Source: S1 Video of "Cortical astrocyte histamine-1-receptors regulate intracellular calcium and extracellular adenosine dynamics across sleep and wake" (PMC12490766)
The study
The authors use acute slices of mouse visual cortex, and recordings in freely moving mice, to study how astrocytes respond to the neuromodulator histamine (HA) and what the histamine-1-receptor on these cells does.

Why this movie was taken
It belongs to a bath-application series in which slices receive 0.5, 5 or 100 µM HA; this one receives 0.5 µM. Astrocytes express the calcium sensor GCaMP6f (greyscale, brighter when calcium rises) after virus injection in newborn pups; no receptor deletion is described for this series. TTX (1 µM) is in the bath throughout to block neuronal action potentials. Single-panel two-photon view of one imaging plane, 60× objective. The caption says an overlay marks calcium events detected by the AQuA software. The label "HA" at top left marks the time of HA entry; the clock at top right reads min:s, 00:01 to 06:00. Acquired at 1.42 Hz; the caption gives a display rate of 0.47 Hz, and many frames in the file are repeats. Scale bar 20 µm.

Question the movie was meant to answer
What is astrocyte calcium activity like before and after 0.5 µM HA enters the bath, and does it differ in number, size, duration or location of events?

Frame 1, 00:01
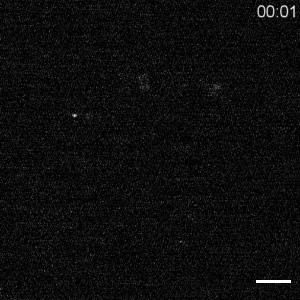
The astrocytes of this visual cortex slice are near rest, with low cytosolic calcium across most of the field. Each astrocyte has a soma and a dense arbor of fine processes that contact synapses and vessels. In the brain, histamine comes from axons of hypothalamic tuberomammillary neurons. The H1 receptor typically couples through Gq to phospholipase C and IP3, which releases calcium from the endoplasmic reticulum; pumps then clear it. Astrocytes also produce small, local calcium events without added agonist. The experiment asks whether 0.5 µM histamine, the lowest dose in the series, changes this activity. TTX blocks action potentials, so a response would not need neuronal spiking, though spike-independent transmitter release remains possible.

Histamine has not yet entered, as no HA label is present. GCaMP6f is dim at resting calcium, so the dark areas, including the enlarged region, may still hold many quiet astrocytes and processes. Two faint patches, each roughly 5–10 µm across, are probably somata with slightly more indicator or calcium. One compact spot about 2 µm wide is much brighter; it could be a local calcium event in a process or a stable fluorescent inclusion, and only its persistence will tell. No event overlay is visible, and one frame cannot give an event rate.

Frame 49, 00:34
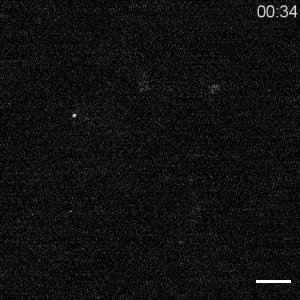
The astrocytes stay quiet through this first half-minute of baseline, with no clear calcium rise or spread in any soma or process and still no HA label. The two probable somata hold the same faint GCaMP6f signal in the same places, so their cytosolic calcium is probably near rest, with pumps and leak in balance.

The compact bright spot raised earlier now looks less like a calcium event: it stays in place for 33 s without a steady decline or spread, and its small fluctuations match frame-to-frame noise. Local astrocyte events in other slice work usually rise and fall within seconds to tens of seconds. It is more likely a stable fluorescent inclusion or indicator aggregate, though a process with lasting high calcium is not excluded.

A few dimmer specks come and go near the noise level, too weak to count as events. Very short or very small events could be missed, but this plane provides a low baseline for judging 0.5 µM histamine.

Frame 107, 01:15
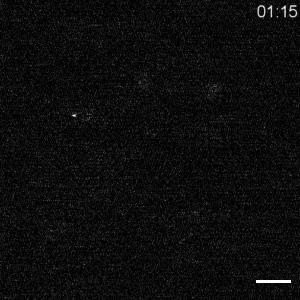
The astrocytes remain near rest through this further 41 s of baseline: no soma or process shows a calcium rise that stands clear of the noise, and there is still no HA label or event overlay. The two probable somata keep their faint GCaMP6f signal, flickering without a sustained trend.

The compact bright spot dims briefly around 00:48 and is bright again by 00:55, always in the same place. A small focus shift or noise could explain this in a stable inclusion, which remains the likelier reading, though a calcium fluctuation in a fine process is not ruled out. Beside it, a faint patch holds the same level from the start of the recording to 01:15, so it is a standing structure, perhaps another dim soma or a process seen in cross-section, not a calcium rise.

One of the dim specks earlier put down to noise recurs at the same site until about 01:08, so it probably marks a real small structure, but not a clear calcium event.

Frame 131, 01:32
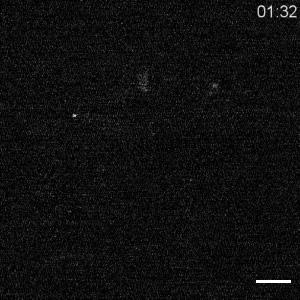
The astrocyte with the more central soma begins a weak, slow calcium rise before any histamine has entered. From about 01:25 its soma's GCaMP6f signal sits roughly 40–50% above its earlier level, and it shows at 01:32 as an elongated patch about 12 µm long. The other probable soma and the compact spot do not change with it, so a general brightening or focus shift is a poor explanation. Spontaneous IP3-driven release from the endoplasmic reticulum, running slightly ahead of pump clearance, would fit. The rise is small and no event overlay marks it, so it stays a candidate.

The faint patch beside the compact bright spot flickers around a constant level and shows no rise, so it is a standing structure rather than an event. The compact spot keeps its place and brightness, as a stable inclusion would. With no HA label yet, none of this can be credited to histamine.

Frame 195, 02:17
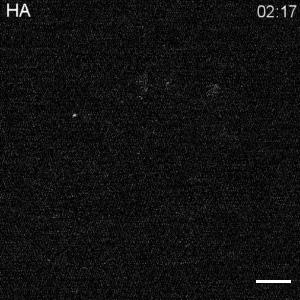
An astrocyte site has produced a local calcium event that started before histamine entered, so spontaneous release occurs in this field. AQuA marks the site from 01:55, about 14 µm from the more central soma, and it is bright over roughly 6 × 9 µm by 01:56. The HA label appears at 02:00, when the event is already five seconds old. The mark shrinks and is gone after 02:02, a total of nearly 8 s. The site lies in the central astrocyte's territory, probably in a process: in the paper's movie of this same field with 100 µM histamine, it lights up within that cell's arbor.

The site brightened faintly from about 01:35, and the central soma's weak rise lasted until about 01:47 and was back at its earlier level by 01:56. The whole cell may therefore have been slightly more active before histamine. Early arrival of the drug cannot be excluded, but the weak brightening began some 25 s before the label.

After the label the site keeps a dim signal to 02:17, and both probable somata stay near their usual level. No new event is marked in the first 17 s of histamine.

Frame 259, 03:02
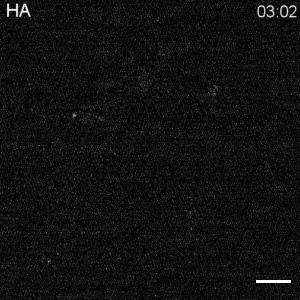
The astrocytes still show no network-wide calcium response about a minute after histamine entry. No AQuA overlay marks an event, and both probable somata keep their faint, flickering GCaMP6f signal. At 0.5 µM, with the drug perhaps still building up in the tissue, H1 receptors may generate too little IP3 to trigger regenerative release from the endoplasmic reticulum. That is a guess, since neither IP3 nor local histamine is measured here. In the paper's movie of this same field, 100 µM histamine fills the central astrocyte with calcium within about 10 s of its label, so the cell can respond; the lower dose is a likely reason for its quiet here, though the state of the slice may also differ.

The best candidate for a weak change is a faint patch about 20 µm from the central soma, within its arbor, which rises from about 02:58 and is still present at 03:02. It is unmarked but stands clear of that site's earlier signal. The trail beside the compact spot also extends along roughly 14 µm at 03:02. The site marked around the label keeps a dim, fluctuating signal and fades by 03:02, with no renewed event.

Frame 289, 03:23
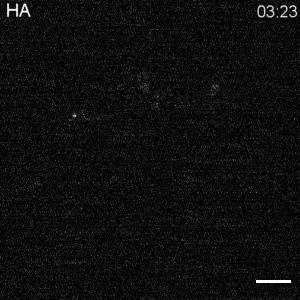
The astrocytes still show no clear response to histamine some 80 s after the label appeared, but the area around the more central soma may be slightly more active. The faint patch about 20 µm from that soma fades after 03:06, having lasted about 8 s. A smaller patch about 14 µm from the soma emerges faintly, is clearest at 03:13 and is lost by 03:23. Its position matches the site marked around the time of the label, so it is probably the same process.

A rise and fall over 8–15 s would suit small IP3-driven releases followed by pump clearance. However, the signals are weak, no AQuA overlay marks them, and similar flicker preceded histamine. Another faint patch, about 13 µm from the soma, is weakly present from about 03:14 and clearer at 03:23; it does not move, so it cannot be read as calcium spreading.

The trail beside the compact spot shrinks back from its 03:02 extent, arguing against a growing rise there. The other soma only flickers.

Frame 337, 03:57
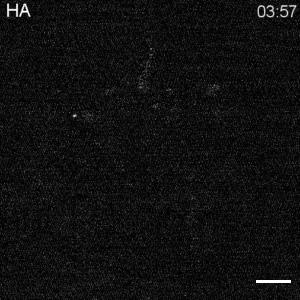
The central astrocyte is now producing weak local calcium rises in its processes, which end with a whole branch becoming visible. At 03:25–03:26 and again at 03:31–03:34 a spot about 23 µm from the central soma brightens for 2–3 s and falls back, and from 03:35 to 03:43 a broader faint patch glows about 26 µm from the soma in another direction. AQuA marks none of them, but each stands clear of that site's earlier signal. They are too brief and too separate to be one wave, and suit small releases from the endoplasmic reticulum in individual processes.

At 03:57 a thin, beaded GCaMP6f signal runs about 20 µm from the central soma toward the spot that had flickered. In the paper's 100 µM movie of this field the same line fills as a main branch of this cell, so this is probably calcium rising in a real branch. H1-driven, IP3-dependent release could produce it, as could spontaneous activity, and no direction of spread can be read from one frame. Both probable somata only flicker.

Points along the trail beside the compact spot brighten at 03:36–03:41 while the spot itself dims, so that trail is probably a process of its own.

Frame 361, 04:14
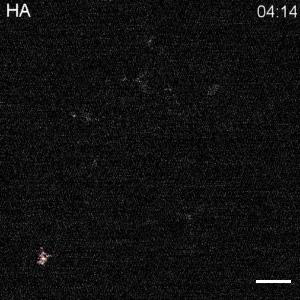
Astrocyte processes are now producing local calcium events about two minutes after histamine entry. The branch rise seen at 03:57 becomes two bright sites on it, about 9 and 23 µm from the central soma. AQuA marks the outer at 03:58 and the inner within a second, and both peak at about 04:00. The stretch between them stays weak, and the outer site is not behind the inner one, so near-simultaneous release at two sensitive spots fits better than a wave travelling out from the soma. The inner mark is gone by 04:02 and the outer by 04:05. The soma body shows no matching rise, so calcium stays in the branch. The outer site is the one that flickered half a minute earlier.

A separate site over 100 µm away, probably in another astrocyte's process, is marked from 04:12 and by 04:14 spans roughly 10 µm. It is about as bright as the branch sites and broader than the outer one.

Three marked sites become active within 15 s, after none newly marked since the label. This fits H1-driven IP3 release at scattered sensitive sites. One marked event began before histamine, so chance clustering of spontaneous events remains possible, and most of the field is still quiet.

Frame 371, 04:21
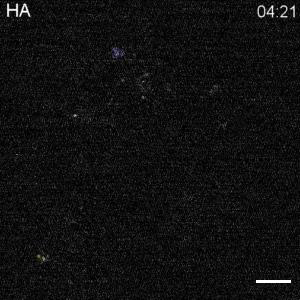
The astrocytes continue to produce separate local calcium events, with one site declining as another rises. The strong event far from the central soma stays bright through 04:16 within about 10 µm, then weakens to a small remnant by 04:21. A fast rise and a decay over about 5 s suit brief release from the endoplasmic reticulum followed by pump clearance. AQuA changes its mark there between 04:15 and 04:17, so the software probably scores two overlapping events, perhaps neighbouring parts of one process or a second release; the event count may exceed the number of distinct sites.

A new event is marked at 04:17, about 23 µm from the central soma, and widens to roughly 7 µm by 04:21. It could lie in a process or a small soma. It is over 120 µm from the fading site, with no visible spread between them, so independent H1-driven releases are more plausible than a travelling wave. Spontaneous activity remains possible. The probable somata still only flicker.

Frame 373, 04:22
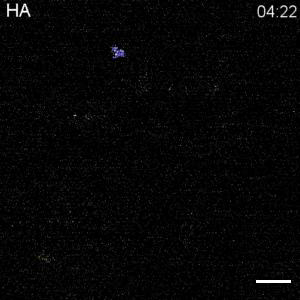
The astrocyte site about 23 µm from the central soma is still in the rising phase of its calcium event, while the distant site is finishing its decay. Over about one second, the newer site's GCaMP6f signal roughly doubles, although the background of the whole display is darker in this frame. The active area grows by about half, to 8–9 µm across, and becomes irregular, with a small lobe facing away from the central soma. Strong brightening with limited spread suggests that calcium is still being released faster than it is cleared within one small domain, probably through IP3 receptors. The lobed outline suits a cluster of processes better than a rounded soma, and in the paper's 100 µM movie of this field the site lies in the central cell's arbor, with no cell body there.

The distant site is now only a faint remnant about 10 s after it was first marked, which supports a brief release followed by clearance. The central soma shows no rise, so the neighbouring event has not visibly invaded it. Histamine may drive this local activity, but spontaneous release remains possible.

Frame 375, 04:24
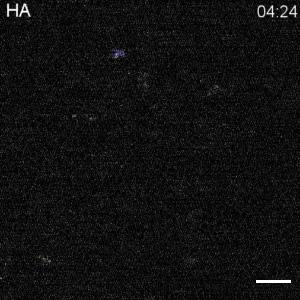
The astrocyte site 23 µm from the central soma has passed its peak, and calcium there is now falling. Its GCaMP6f signal stays strong at 04:23. By 04:24 it is about half its peak, although the surrounding field is brighter than at 04:22, so a general dimming of the image does not explain the loss. The lobe facing away from the soma disappears, leaving a band about 8 µm long. The lobe may be a thinner process that clears sooner, since its high surface-to-volume ratio favours pumps, but a signal falling below detection would look the same. A rise over about 5 s and a fall starting within 1–2 s fit release that shuts off while SERCA and plasma-membrane pumps continue.

The distant site keeps a faint signal at 04:24, about 12 s after it was marked. That site was darker than this before its event, so a slow tail of calcium is likelier than a resting structure. Both probable somata are faintly visible, within their usual flicker, so the calcium has not visibly spread to them.

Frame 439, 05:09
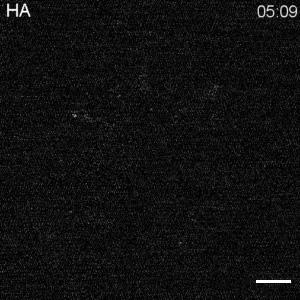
The central astrocyte's soma region has itself produced a brief calcium event, after which the field returns close to baseline. At 04:27–04:28 AQuA marks about 7 × 12 µm on the pole of the central soma that gives rise to the main branch. The GCaMP6f signal rises and falls within about 2 s. It covers the branch base and part of the soma, while the far end of the soma changes little, so release near the root of the branch probably entered the soma only partway. It is the first marked event to reach this soma, and it falls at the end of the cluster that began at 03:58. The site 23 µm away is dark by 04:26.

Weaker activity follows. That same site brightens slightly, unmarked, from 04:38 to 04:50, most at 04:46, and then returns to its former darkness, as a small second release would. The distant site stays a little above its pre-event level until about 04:50, with a short rise at 04:38, so a slow calcium tail or small repeat releases fit better than a resting structure.

No event is marked from 04:29 to 05:09, when a faint trail runs about 20 µm from the compact spot, probably a process. Histamine is presumably still present, so H1 desensitisation or IP3-receptor refractoriness could limit release, as could the end of a chance cluster.

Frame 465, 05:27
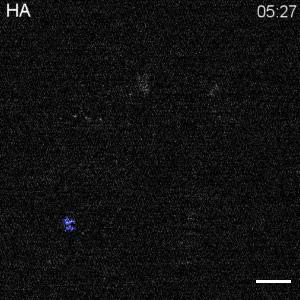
The astrocytes have resumed local calcium events more than three minutes after histamine entry, so the pause up to 05:09 was not a lasting shutdown of release. The first event is marked from 05:17, peaks at 05:19 over about 7 µm, roughly 21 µm from the less central soma, and is gone by 05:23. A second, about 90 µm away, starts at 05:25 and spans 8 µm by 05:27; almost no signal stood there before it. This second site lies about 25 µm from the distant site active at 04:14. In the paper's 100 µM movie of this field both sit on one continuous strand, so they probably belong to processes of one astrocyte. No spread links the events of this interval, which suits separate IP3-driven releases better than a wave and makes lasting H1 desensitisation less likely. Spontaneous release still fits.

The trail beside the compact spot persists as aligned specks, supporting a real process. One point on it, about 14 µm from the spot, brightens at 05:24 and weakens by 05:27, unmarked. Both probable somata stay within their earlier flicker, and the event 21 µm from the less central one does not reach it.

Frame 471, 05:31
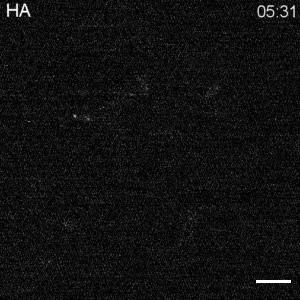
The astrocyte site marked since 05:25 is clearing its calcium, so this is another local event, about 6 s long. Its GCaMP6f signal is strongest at 05:27–05:28, weakens from 05:28–05:29, and shrinks in place to a small core before the AQuA mark is lost by 05:31. GCaMP6f itself releases calcium at roughly 1–5 per second at room temperature (PMC5138832), so this 3–4 s fall probably reflects mainly the cell's own handling: IP3-receptor release shuts off while SERCA and plasma-membrane pumps continue. With no visible spread, the signal fits one process domain.

Clearance is incomplete. The faint patch left at 05:31 is about four times the signal at this site before the event, although far below the peak. Lingering calcium, or continued low-level release, explains this better than a resting structure, which should have been visible earlier; a small focus shift is possible.

About 70 µm away, a faint trail roughly 16 µm long is visible. It matches a dim process-like structure present throughout the recording and shows no rise. Both probable somata only flicker, so there is no network-wide response, and these frames cannot separate histamine-driven from spontaneous release.

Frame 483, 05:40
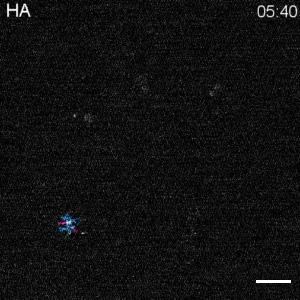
The astrocyte site whose mark was lost at 05:31 is releasing calcium again, in a larger event that is near full size at 05:40. Its signal never returned to its level before the first event: a dim patch remains until 05:35. By 05:36 AQuA marks about 5 µm at the same place, and by 05:40 the active area is roughly 13 µm across and brighter. Its edge advances at just under 1 µm/s on several sides, which suits IP3-receptor release recruiting neighbouring receptors through calcium-induced calcium release. Starting from a raised calcium level could help, since moderate cytosolic calcium typically sensitises IP3 receptors. Recurrence within seconds suggests that the store was not exhausted and refractoriness was brief.

A cell body is not evident here. In the paper's 100 µM movie of this field the site is a thickened part of a strand of processes, so a process domain with side branches fits better than a soma. AQuA adds a second, overlapping mark from 05:38, so one site may count as two events. Histamine acting through H1 could promote such repetition, as could spontaneous release.

The event stays local: both probable somata only flicker.

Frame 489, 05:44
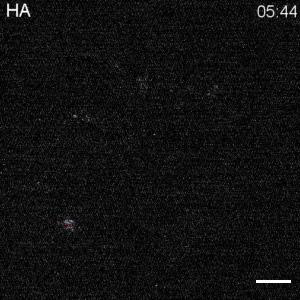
The astrocyte site that was releasing calcium at 05:40 is clearing it, but a fresh small release may already be starting. Activity holds its full extent of about 13 µm until 05:41, so 05:40 was close to the peak. From 05:42 the margins drop out first, and by 05:43–05:44 only a core of about 8 µm remains. Release has probably shut off while SERCA and plasma-membrane pumps continue. Thin outer branches may clear sooner, but a weaker rise at the edges falling below detection would look the same.

This event lasts about 8 s, against about 6 s for the previous one there, so the release was somewhat longer and clearly wider. At 05:44 AQuA places a new mark on part of the core while the signal edges up rather than continuing to fall. That could be a third, small release or noise on the tail. The core lies where the dim patch persisted between the earlier events, as calcium lingering at the most active spot would. No calcium visibly reaches other sites.

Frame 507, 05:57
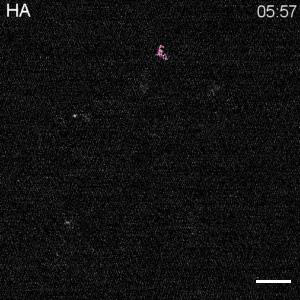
A new astrocyte process site near the central soma starts a local calcium event, while the repeatedly active distant site completes a small third release. The new event is marked from 05:55 and spans about 8 × 10 µm by 05:57, roughly 20 µm from the soma; almost no signal is there a second earlier, so the rise takes about 2 s or less. It is about 25 µm from the 04:17 site and does not reuse it. It lies about 9 µm from the outer branch site of 04:00, and it is where an unmarked patch glowed around 03:02. It therefore probably belongs to another process of the same arbor. The central soma stays faint, so the calcium has not visibly invaded it.

At the distant site the signal rises again to a peak at 05:45 and spans about 8 µm, and the mark is gone after 05:48. This small re-rise makes a third release likelier than a rescored tail. The patch left afterwards stays several times brighter than before the first event there, so calcium probably remains raised.

An unmarked patch about 22 µm from the central soma brightens for 2–3 s around 05:49. Nearly four minutes after histamine entry, activity is sparse, local and partly repetitive, without a network-wide response. This is compatible with weak H1 drive, but also with spontaneous release.

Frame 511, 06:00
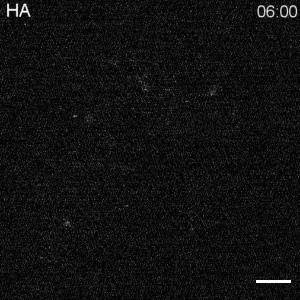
The astrocyte process site near the central soma ends its calcium event almost as quickly as it began. Its signal is already weaker in a second frame at 05:57, and both signal and AQuA mark are gone by 05:58, after about 3 s in all. So brief a rise suggests a small release that shut off early while pumps and diffusion cleared the calcium, though a weak tail could hide in the noise.

A faint patch about 20 µm from that soma, in another direction, shows at 05:58–05:59. Unmarked and near noise, it does not establish spread. The repeatedly active distant site still glows dimly, about five times above its level before 05:25, so calcium there has probably not fully recovered; both probable somata stay faint.

The recording ends with these astrocytes otherwise near rest. One marked event began before 0.5 µM histamine, none was newly marked in the following two minutes, and about ten brief, local releases came after that. In awake mouse visual cortex, astrocytes also produce local spontaneous events when spiking is blocked, clustered at hotspots (PMC4632942). The sequence fits weak, delayed H1 drive, but one event in a two-minute baseline cannot exclude spontaneous release, or support a comparison of event size, duration or location.

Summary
Astrocytes hold cytosolic calcium low with pumps and can release it locally from the endoplasmic reticulum. Histamine binding to H1 receptors would typically promote this through Gq and IP3. In this visual cortex slice the astrocytes were mostly near rest before histamine, but not silent. The central soma brightened weakly from about 01:25 to 01:47, and AQuA marked one process site near it from 01:55, five seconds before the HA label at 02:00; that event ended after 02:02.

No new event was marked for about two minutes, though weak, unmarked rises appeared in the central cell's processes from 02:58. From 03:58 to 04:28 the cells produced a cluster: two sites on the central cell's main branch, one over 100 µm away, one about 23 µm from the central soma, and a 2 s event at the soma's branch-facing pole. After a pause, sites became active at 05:17 and 05:25. The 05:25 site released calcium again at 05:36, growing to about 13 µm, and probably a third time at 05:44; a last brief event came at 05:55–05:57. Neither probable soma showed a sustained response to histamine. By 06:00 the cells were near rest, except that the repeatedly active site stayed dimly raised.

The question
The movie answers the question partly. Number: one event was marked in about two minutes before the label; about ten releases at seven or eight sites followed in four minutes, all after 03:57. At a constant rate, so lopsided a split would arise by chance about once in ten, so the increase is suggestive only. Size and duration: the baseline event reached about 6 × 9 µm and lasted nearly 8 s, across the label; later ones spanned about 6–13 µm and lasted about 2 s to over 10 s. Location: mostly processes, many in the central cell's arbor, once reaching its soma. One baseline event cannot support a comparison of size, duration or location. 01:55 shows that baseline event, 04:21 two separate sites, 03:02 the absence of marked events. The paper's 100 µM movie shows the same field: there the central soma and arbor fill with calcium within about 10 s of the label. These cells can therefore respond strongly, and 0.5 µM gives at most a weak local effect, although the order of the two recordings is unknown. One field and no vehicle or H1-blocked recording at this dose leave spontaneous activity possible.

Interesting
1. One site was clearly reused: it fired at 05:25, again at 05:36 over a wider area, and probably at 05:44. The outer branch site also flickered twice before its marked event at 03:58. Such spots may have dense IP3 receptors; astrocyte hotspots in visual cortex persist without spiking (PMC4632942). Recurrence is fairly certain; the cause is a guess. Longer recordings, H1 block and IP3R2 deletion would test it.

2. At 03:58–04:00 two sites 14 µm apart on one branch peaked within a second, with weak signal between them and none added in the soma; half a minute later the soma's branch-facing pole rose briefly. Weak drive may stay compartmentalised and only reach the edge of the soma. Moderately sure: the 100 µM movie supports the branch and soma being one cell, but out-of-plane calcium is unseen. Fast volumetric imaging with a histamine dose series would test it.

3. The repeatedly active site did not return to its earlier level: it stayed about four to five times brighter than before 05:25 until the end, while the compact spot dimmed over the recording. The step coincides with the first event there, which favours lingering calcium or continued low-level release over focus drift. Moderate to low confidence; ratiometric or lifetime calcium imaging would separate these.

